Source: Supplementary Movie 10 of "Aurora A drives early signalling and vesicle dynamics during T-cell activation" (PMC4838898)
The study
Aurora A is a kinase best known for its work on microtubules in cell division. The authors block it with the drug MLN8237, or delete its gene, and test what it does when T cells are activated through their antigen receptor.

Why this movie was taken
It is part of the tests on the actin cytoskeleton. Human Jurkat-derived T cells expressing mCherry-β-actin (red, reports actin) were filmed by confocal microscopy as XYZ stacks. Left panel: vehicle (DMSO). Right panel: MLN8237, also present during imaging. The title of the caption and the main text describe T cells meeting antigen-presenting cells (APCs; SEB-pulsed B cells, without mCherry-actin), although the caption also mentions an anti-CD3/CD28-coated surface. Blue is not explained; it may be the bright-field image or the APC dye. One stack every 25 s, 19 frames, clock 0 to 450 s. Scale bar 10 µm.

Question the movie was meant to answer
How is actin distributed in the T cell over time under stimulation, and does blocking Aurora A make any difference?

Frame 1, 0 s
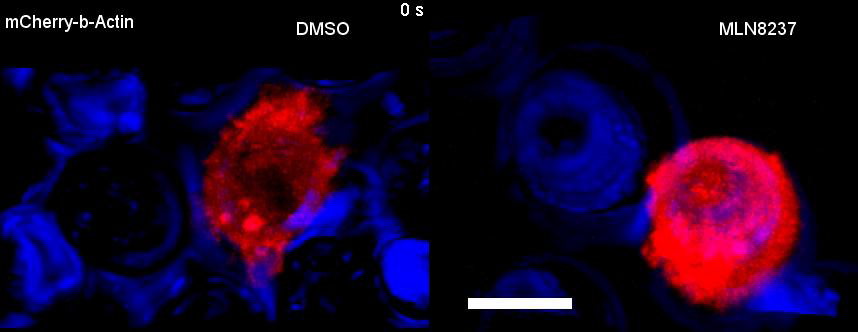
The two T cells carry mCherry-β-actin, which marks the cortical meshwork that gives each cell its shape and pushes out its ruffles. In T cells generally, antigen-receptor engagement works through Lck, ZAP-70, LAT and Vav to activate WASP and WAVE. These drive Arp2/3 to build branched actin at the contact, spreading the T cell over its partner; in Jurkat–B cell contacts this protrusion needs Arp2/3 and WAVE2 (PMC3890291). The actin then typically becomes a peripheral ring around a cleared centre, flowing inward and helping to carry receptor microclusters. The experiment asks whether this remodelling needs Aurora A activity.

At clock zero both cells already have uneven cortices. The DMSO cell is elongated, with a ruffled actin-rich cap at one end and, toward the other, a few bright foci beside a tapering protrusion; its dim interior is probably the nucleus. The MLN8237 cell is rounder, with a bright cortex all round, but its actin is densest on one flank, which lies roughly at right angles to the direction of a large unlabelled neighbour. Only small, jagged projections reach out near where the two cells adjoin. That neighbour may be the APC, but the dense patch does not face it and no flattened synapse is evident, so it is more likely a ruffle or a migratory cap. The inhibited cell can still hold polarised cortical actin. Its stronger signal may only reflect reporter expression.

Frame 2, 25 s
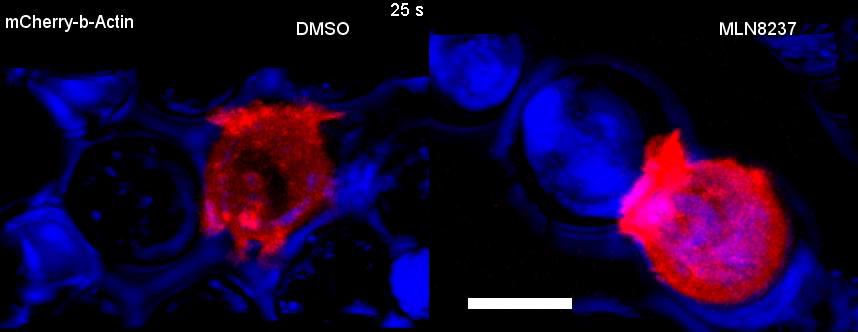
Both T cells rebuild their cortex within one 25 s interval. The MLN8237 cell now concentrates actin in a broad, jagged lamella on the side facing the large unlabelled neighbour, with a new pointed lobe reaching several micrometres along that cell's edge. The dense patch on its lower flank has thinned, leaving a more even rim. Growth at that speed fits Arp2/3-driven protrusion, probably from fresh assembly at the contact plus loss of filaments elsewhere. If the neighbour is the APC, a synapse is starting to spread with Aurora A inhibited, strengthening the earlier hint that polarised actin does not need its activity.

The DMSO cell flattens its ruffled cap into a wide, actin-rich front with pointed lateral extensions, while its opposite tapering protrusion shortens. No clear partner is visible at that front, so it could be a synapse or a migratory or surface-spreading edge. The neighbours' altered texture suggests a focus shift, which may exaggerate some redistribution.

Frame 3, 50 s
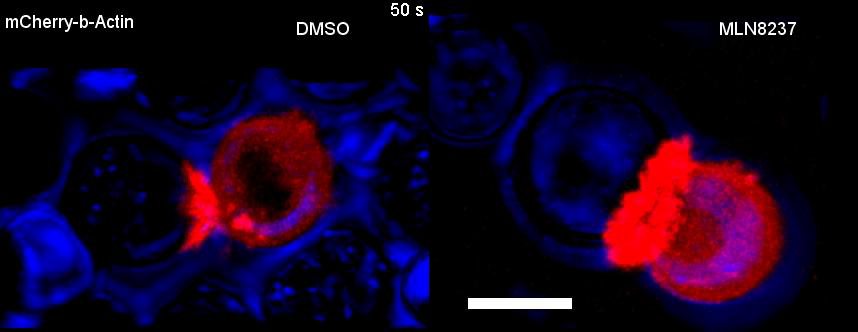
Both T cells now commit their actin to one neighbour, as expected when receptor signalling focuses Arp2/3-driven assembly at a contact. The DMSO cell has lost its ruffled front and tapering protrusion and rounded up. A dense actin fan, 8–9 µm across, has opened against the adjacent round cell and joins the body through a narrow neck beside the remaining bright foci. The earlier front was therefore probably a transient exploratory ruffle rather than a synapse. Its collapse may have freed actin monomers for the fan, though local assembly need not draw on that pool.

The MLN8237 cell has widened its lamella, about 11 µm long at 25 s, into a thick, ragged sheet of 13–14 µm over its neighbour's edge. Its remaining cortex is about a fifth dimmer than at 0 s, so actin is probably being redistributed toward the contact. Rapid actin spreading at a contact thus proceeds under Aurora A inhibition. This sheet was visible one interval before the DMSO fan, so a head start probably explains much of its greater size, though viewing angle and reporter level may add. Neither contact shows a clear cleared centre.

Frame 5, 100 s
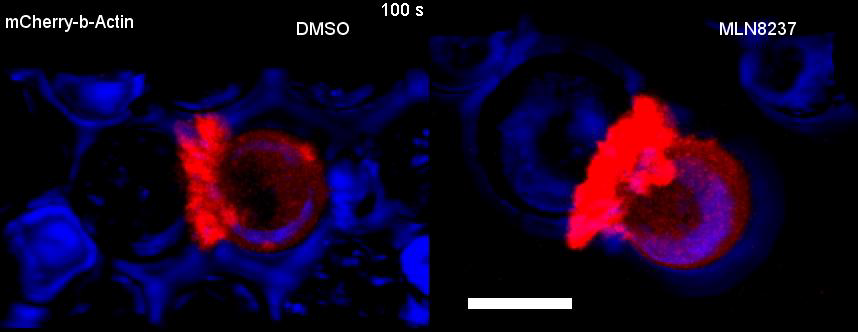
The DMSO cell turns its narrow-necked fan into a full contact. Its actin spreads along the partner from 8–9 to about 12 µm in the first 25 s, then reaches only about 13 µm while the sheet thickens and the body closes up behind it across most of its face. This sequence fits fast Arp2/3-driven spreading, then consolidation, probably with actomyosin tension drawing the body in. The foci beside the neck fade or merge into the contact, while a small patch persists on the far cortex.

The MLN8237 cell, already spread, lengthens its sheet more modestly, to about 16 µm. Its edge breaks into lobes, then straightens into a continuous band while a dense tongue extends back over the body. That tongue could be inward-flowing actin, a ruffle, or a tilted part of the contact.

In both cells the cortex away from the contact loses about a third of its reporter signal in these 50 s. As the sheets grow at the same time, cortical actin is probably being disassembled and reused at the contact, though bleaching may contribute. Actin thus redistributes under Aurora A inhibition too, and the narrowing size gap favours the earlier start over a drug effect. Saturation within the sheets prevents comparing actin density, and no clearing is certain from this side view.

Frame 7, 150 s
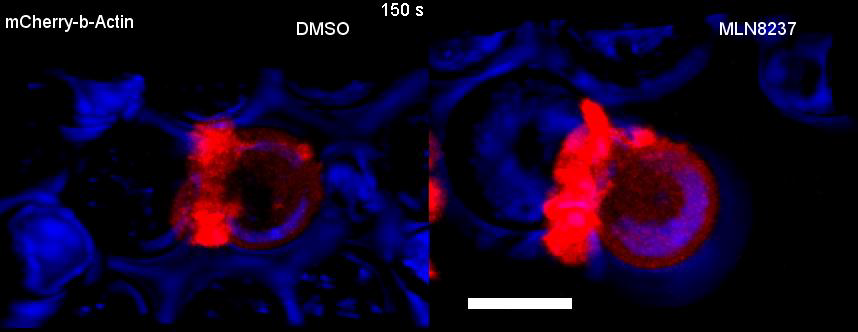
Both T cells now hold their contacts rather than enlarge them, while the actin inside keeps turning over. The DMSO cell briefly sends a thin projection past one end of the contact, then loses it, so the main sheet stays about 12–13 µm long. Its actin becomes densest at the two ends and falls to about half between them, and a faint lobe spreads over part of the partner. In a contact seen edge-on, this would fit an early peripheral ring with a partly cleared centre, though two separate ruffles could look the same.

The MLN8237 cell keeps a sheet of about 15 µm as it and its neighbour shift together by 2–3 µm. Another nearby cell moves the other way, so this is not simple drift and suggests firm adhesion. One end narrows to a finger-like projection. The tongue over its body shrinks within 25 s to a small cortical patch, making a transient ruffle or tilted fold likelier than sustained inward flow. The cortex away from the contact stops dimming, so the earlier loss was probably redistribution rather than steady bleaching. Inhibition thus still permits contact maintenance and edge remodelling, but clearing is not evident here; the thick, near-saturated sheet could hide it. A second actin-expressing cell enters the field on the far side of the same neighbour, about 9 µm from this sheet.

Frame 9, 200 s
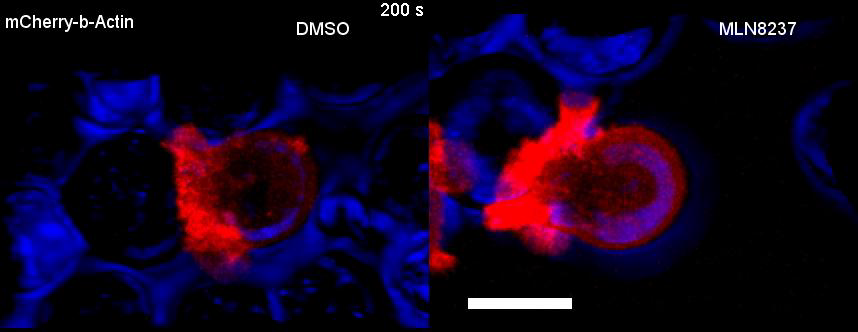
Both T cells keep remodelling the edges of their contacts while their bodies trail behind. The DMSO cell's actin front advances about 1 µm toward its partner and the rear follows by nearly as much, so the cell moves up as a unit. The contact lengthens to roughly 14 µm, counting a faint lobe at one end. A pointed extension along the partner appears by 175 s and has mostly withdrawn by 200 s. The denser ends give way to a more continuous band, weakening the earlier ring reading. Its far cortex has dimmed further, to under half its 50 s level, by 175 s and then holds.

The MLN8237 cell's thick sheet breaks up on its inner side by 175 s, then resolves into a narrower band along the partner, about 15 µm long. Dim cytoplasm fills the space behind it as the body draws out into a broad cone, its rounded rear lying 1–2 µm farther from the front than at 150 s. Inner filaments probably disassemble while adhesion at the contact stretches the body, though rotation of the contact could contribute. The ends flare into lobes and the small cortical patch disappears. Actin turnover thus continues under Aurora A inhibition, but neither contact shows a certain cleared centre. The second actin-expressing cell closes to about 2 µm from this contact, on the other side of the same neighbour.

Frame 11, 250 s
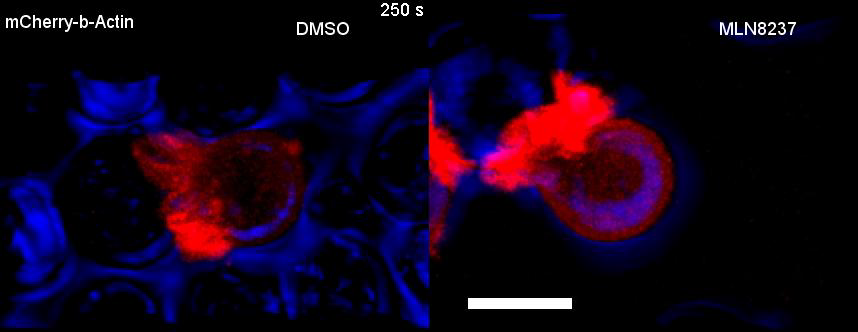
The DMSO cell breaks its continuous contact band into two lobes by 225 s, as cortical actin in the middle of the contact falls to about half the level at the ends. This partly revives the ring reading, since a peripheral actin ring seen edge-on would show two dense ends. By 250 s the gap has partly refilled and the ends diverge. One reaches about 1 µm further over the partner as a faint, hollow-looking sheet no denser than the middle, while the other condenses into a bright patch. That quick loss of symmetry keeps separate ruffles possible. Local differences in assembly and disassembly probably drive it.

The MLN8237 cell draws its band into a straight strip and the lobe along its side back to a thin flank by 225 s. By 250 s its actin has gathered into a thick mass near one end, overlapping the body, with a smaller lobe at the other. Contact length stays near 13–15 µm, so Aurora A inhibition still permits large redistribution. A central clearing is not evident, though saturation or contact rotation could hide one. The second actin-expressing cell, its own dense actin against the same neighbour, extends a point that all but touches the smaller lobe by 250 s, so the two probably share a partner.

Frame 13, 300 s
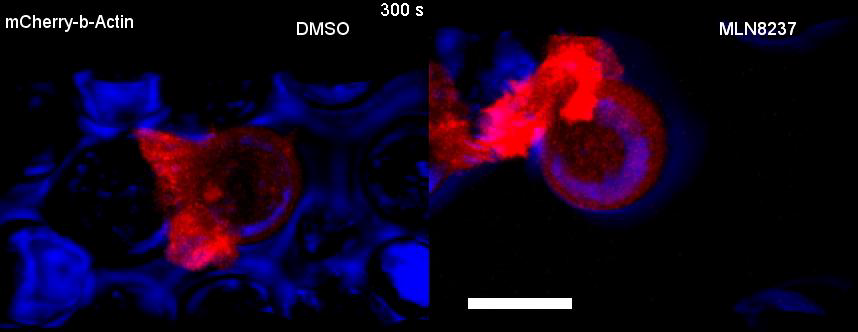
The DMSO cell partly bridges the gap in its contact, then shows two dense regions again. By 275 s actin forms a narrow dense strip along the partner while the brighter end lobe sends out two short spikes. By 300 s the strip has broadened into a wedge along one half of the contact, the spikes have rounded into a lobe at the other, and actin between them falls to just over half their level. The contact remains about 14 µm long. The dim zone lies at about the same place along the contact as at 225 s, so partial clearing inside a changing ring remains possible, but ruffles that grow and shrink on either side fit as well. A small actin focus in the body behind the contact persists.

The MLN8237 cell splits its actin mass: one dense lobe stays on the partner, and a tongue arches back over the body, with dimmer actin between them. That gap is the first hint of clearing under inhibition, but a folded ruffle could also produce it. Body and contact shift together by about 3 µm, so adhesion holds. The second actin-expressing cell fans out beside the first one's lobe by 275 s and merges with it in the image by 300 s. They may share an APC, which makes the contact harder to assign. One end of the contact also reaches the limit of the imaged field.

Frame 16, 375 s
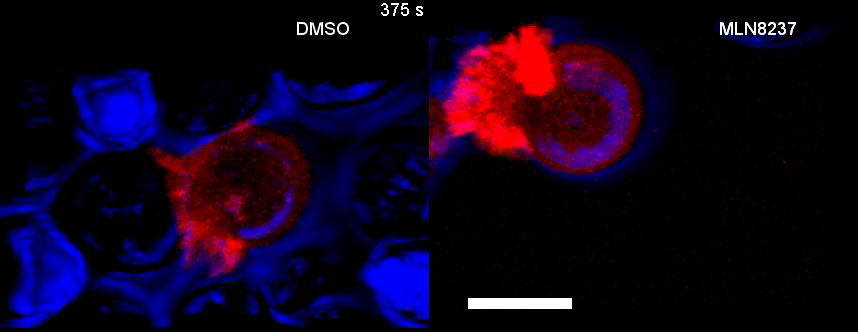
The MLN8237 cell opens its folded contact actin into a broad, fringed fan, with Aurora A still inhibited. The arching tongue shortens by 325 s, then the sheet widens, and by 375 s a ragged, finely streaked border sweeps round a dimmer interior that opens toward the body. Because this dim zone persists and enlarges from 300 s, partial clearing becomes more plausible. A tilted contact now seen partly face-on, or a cup-shaped ruffle, would look similar. Dense actin remains on both flanks, especially as a thick block beside the body. Body and contact travel about 4 µm together and the distance between them hardly changes, so the conjugate moves as a unit and the body is not being drawn in. The neighbouring actin-expressing cell keeps the partner uncertain, and part of the sheet's outer end lies beyond the imaged field.

The DMSO cell thins its contact by 325 s into a weaker, jagged band, still about 13 µm long, with a slender projection at one end and a spiky fan at the other. The area of dense contact actin roughly halves within 25 s and stays low, while the far cortex keeps its level. Bleaching therefore cannot explain the loss; net disassembly probably outpaces assembly between the active edges, though a focus change could contribute. The focus in its body spreads into a diffuse patch.

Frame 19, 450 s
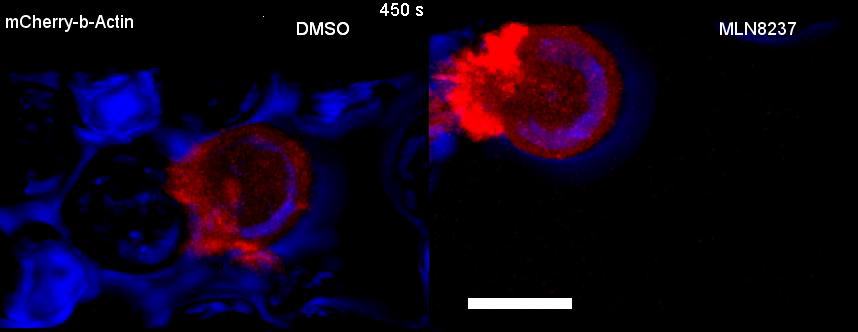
Both T cells are still rebuilding their contact actin at the end, so neither has settled into a static synapse. The DMSO cell partly reverses its earlier thinning: its slender projection broadens into a wedge and a fuller sheet re-forms along the partner by 400 s. The wedge then withdraws, and by 425 s actin gathers toward the opposite end. By 450 s a blunt lobe has regrown where the wedge was, while the other end sweeps back under the body. This alternation within 25–50 s fits local bursts of assembly and disassembly better than a stable ring, though focus also shifts.

The MLN8237 cell gathers its fan into a dense, ragged cup. Its body moves about 2.5 µm and comes nearly 2 µm closer to the contact front, so now the body probably is being drawn in. One end of the contact and part of the body lie beyond the imaged field, so some of the apparent compaction is loss from view. The dim zone narrows but stays open to the body, so partial clearing or a cupped ruffle both remain possible.

Across 450 s, Aurora A inhibition did not visibly prevent actin polarisation, contact maintenance or turnover. With one cell per condition and saturated signal, smaller effects on rate or amount cannot be excluded.

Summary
In T cells generally, antigen-receptor signalling drives Arp2/3-dependent actin assembly where the cell meets its APC, while disassembly and myosin tension reshape the sheet. Both cells here start with uneven cortices, and the inhibited cell's densest actin does not face its neighbour. The MLN8237 cell opens an 11 µm sheet on that neighbour by 25 s and the DMSO cell an 8–9 µm fan by 50 s; by 100 s they measure about 16 and 13 µm. As the contacts build, the cortex away from them loses about half its signal in both cells (by 100 s with MLN8237, by 175 s with DMSO) and then holds. Actin keeps moving within the contacts: the DMSO band shows two dense ends with a dimmer middle at 150, 225 and 300 s and evens out between, while the MLN8237 sheet folds by 300 s, opens as a fan by 375 s and gathers into a cup by 450 s. Both contacts probably persist through continual assembly and disassembly. Focus shifts, and the inhibited cell's partial exit from the field after 300 s, add to some apparent changes.

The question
Partly answered. In both cells actin leaves an uneven cortical distribution, concentrates at one contact by 50 s, and stays there, constantly remodelled, to 450 s. Blocking Aurora A therefore did not visibly prevent polarisation, spreading or turnover. The MLN8237 sheet is larger early on, but it starts one interval sooner, and sizes at equal times after first appearance are close. A central clearing is uncertain in both: in cytotoxic T cells it comes within about 1 min of contact (PMC4448150), whereas the DMSO dim middle comes and goes, and the inhibited cell's dim zone could be a cupped ruffle. One cell per condition, saturation, and no check of drug activity leave modest effects untested.

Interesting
First, the far cortex loses about half its reporter signal as each contact forms, then stays level for over 250 s, which steady bleaching would not produce. Contact assembly may draw on a limited cell-wide actin pool. Confidence is moderate for the redistribution and low for the cause. Photoactivatable actin marked on the far cortex, with and without CK-666, would test whether it moves to the contact.

Second, the DMSO contact's ends alternate between growth and withdrawal within 25–50 s, and its dim middle recurs at about the same place. This could be an unstable ring or local Arp2/3 bursts competing for shared regulators. Confidence is moderate for the behaviour and low for the cause. Faster volumetric imaging with a WAVE reporter, reconstructed face-on, would discriminate.

Third, a second actin-expressing cell appears on the far side of the inhibited cell's neighbour by 150 s, closes in, and meets the first cell's lobe at 250–275 s, probably sharing its APC. The large refolding of the first contact occurs over the same period, so contact between the two could redirect actin. Confidence is moderate for sharing and low for the effect, because the partner leaves the field. Dye-labelled APCs and comparisons of paired with triple conjugates would test it.

